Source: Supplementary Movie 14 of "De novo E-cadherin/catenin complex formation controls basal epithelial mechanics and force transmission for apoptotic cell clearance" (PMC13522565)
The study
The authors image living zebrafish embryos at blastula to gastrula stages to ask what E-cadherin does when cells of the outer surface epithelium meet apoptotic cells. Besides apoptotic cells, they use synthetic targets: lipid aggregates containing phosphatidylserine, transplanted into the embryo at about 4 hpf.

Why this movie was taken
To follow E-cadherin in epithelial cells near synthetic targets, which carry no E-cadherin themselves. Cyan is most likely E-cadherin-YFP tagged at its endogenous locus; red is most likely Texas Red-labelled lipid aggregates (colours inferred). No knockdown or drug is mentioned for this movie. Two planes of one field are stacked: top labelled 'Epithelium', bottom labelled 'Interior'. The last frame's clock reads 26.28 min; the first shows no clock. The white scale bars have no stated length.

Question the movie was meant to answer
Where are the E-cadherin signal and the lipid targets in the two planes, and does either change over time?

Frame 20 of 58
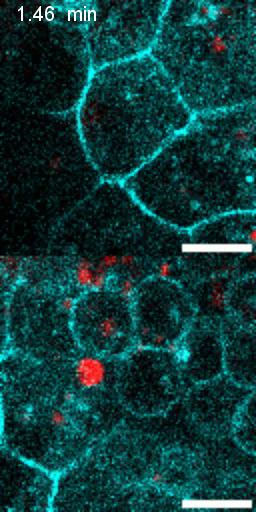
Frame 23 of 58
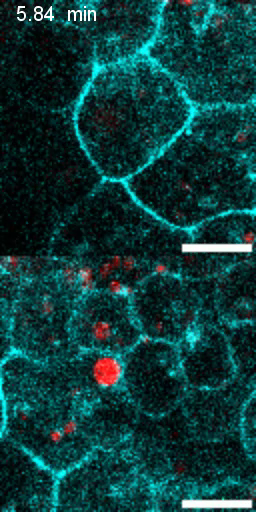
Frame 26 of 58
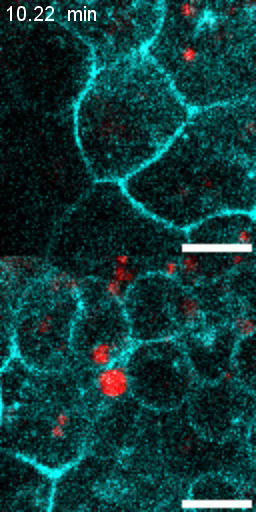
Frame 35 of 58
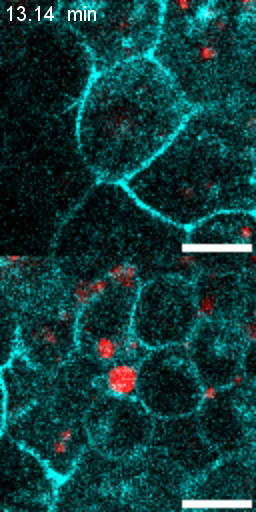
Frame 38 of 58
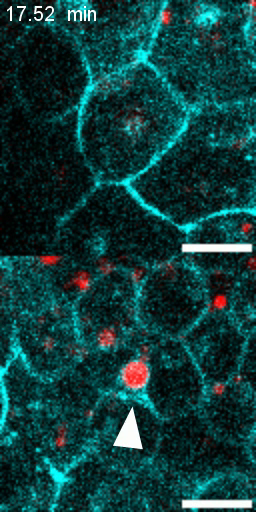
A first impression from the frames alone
The E-cadherin crescent changes sides and often lies behind the target's direction of travel. Seen: E-cadherin-YFP is not fixed on one side of the target. It lies along the upper edge at 8.76-10.22 min, on the lower flank away from the deep cell at 11.68 min, along the upper edge with a streak at 14.60 min, and as a band below the near-complete ring at 17.52 min. The target moves away from the crescent in several steps: from 8.76 to 10.22, just after 11.68, from 13.14 to 14.60, and from 16.06 to 17.52 min. Known: this surface epithelium is reported to use both phagocytic cups and arm-like protrusions that push apoptotic particles. Inference: E-cadherin may mark the membrane of a pushing arm as well as a cup, so the back-and-forth motion could be active handling instead of passive jostling. The notes treat the rim and the movement separately. Caveats: few steps, coarse sampling, deep-cell borders nearby, and the 14.60 to 16.06 min step does not clearly fit.

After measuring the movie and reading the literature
Adhesion-protein crescent shifts sides; no direction link
Around one fat particle that a fish-embryo skin cell is about to swallow, the adhesion protein E-cadherin is brightest on different sides at different times, but only 3 of 6 particle movements go clearly away from the bright side, no more than chance would give.

The test the claim most needs came out against it. Between 8.76 and 17.52 min one lipid particle makes six sampled steps. Only 3 of 6 go clearly away from the E-cadherin side seen before the step; the others are near perpendicular. Shuffling rims among steps gives p 0.16-0.25 in the window and 0.50-0.70 beyond it. Two of the reader's four supporting steps work only with the rim seen afterwards, and by that rule two other steps point towards the rim. The test would have found a link with 45-degree spread in 84% of cases with six steps and in all with thirteen, so a tight link is unlikely, while a loose or brief one is not excluded.

What is seen is a real rim that shifts. E-cadherin around this one particle is like random places in 4 of 4 time points to 4.38 min and brighter in 10 of 10 from 5.84 to 18.98 min. Its brighter side goes from up, to lower left, to up, to nearly all round, to below. Its one-sidedness is no stronger than at random places (7 of 7 time points). The colours are in register.

The crescent is not one structure. In 4 of 7 time points it runs on beyond the particle, as a wedge between deep cells or an epithelial process would; in 3 of 7 it hugs the particle. The band at 17.52 min lies on a deep-cell outline that outlasts the particle. A cup closing round a moving target, crossed by deep-cell borders, is the simplest reading and the authors' own. Which membrane carries the signal, and what moves the particle, are untested and cannot be tested without an epithelium-only label, full depth and blocked arms.

The proposed meaning is already in the source paper. Its text puts E-cadherin at cups and arms, and Supplementary Fig. 1D with MOESM7 shows it on one flank of an apoptotic cell, then as a stalk on another, before movement away from the stalk. The angle measure is negative in that arm movie, but one version is negative in the cup movie too, so it does not single out arms. Of five other movies opened, two show a side-changing rim, both on apoptotic cells; none repeats it on a lipid target. What remains is a shifting rim on one lipid target, expected from the paper, with an unsupported direction link.

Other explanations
1. An E-cadherin-bearing epithelial arm pushes the target before or alongside the cup (about 25%). For: streaks at frames 26 and 36 resemble the authors' arm; lipid aggregates lack motility, and the authors attribute their dispersal to arms. Against: 3 of 6 steps clearly opposite, p 0.16-0.70; a tight link would usually have been detected. Untested: identity of the streak.
2. Only deep-cell borders, no recruitment (about 8%). For: continuation beyond the target in 4 of 7, persistent border at frame 38, one-sidedness no greater than chance. Against: target-hugging rim in 3 of 7 and ring mean above nearly all random places in 10 of 10 late time points.
3. Channel lag or bleed-through (about 2%). Against: register within 2 px in 4 of 4; target core dark in green; no rim in 4 of 4 early time points at equal red brightness.

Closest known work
Nearest opened: PMC13522565 (the source; passages). Same: E-cadherin at cups and pushing arms, and a side-changing signal on an apoptotic cell (Supplementary Fig. 1D, MOESM7). Differs: the lipid-target movie is called only a cup, and no angle is measured. What is left as new: a side-shifting rim on one lipid target, a small extension. PMC3029235 (opened): neutrophils push zymosan about 1 um outward before engulfing it; same push-then-engulf idea, different cells, no cadherin. PMC7588466 (abstract only): E-cadherin and actin flow in zebrafish germ cells, no engulfment. Hoijman et al. 2021, the source's reference 8: not found in searches and not opened; known only through the source and the reviewer file.

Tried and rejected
Local tissue registration gave r of only 0.3-0.6 and is not used. Deep-cell reference track: fitted radius unstable at 27-33 px, so indicative only. Arm movie as positive control: first fit, all 19 steps mean cos -0.31/-0.38, p 0.030/0.011; 15 steps above 2 um -0.24/-0.47, p 0.107/0.004, with an undersized mask at frame 20; disc fit -0.47/-0.45, p about 0.000/0.001. Cup movie, same measure: rim-before +0.09 and -0.25 (p 0.83, 0.47), rim-after -0.46 and -0.55 (p 0.003, 0.025), with jittery fits. These permutations ignore autocorrelation. Static-target bias check on the main movie: pure centring error gives -0.11 to +0.17 (before) and -0.23 to +0.17 (after), so it may account for part, but not shown to account for all, of the cup value; not run on the cup or arm movie. Small second target: rim 1.00-1.51x background in 7 frames, beside deep-cell borders, so not a clean negative control.

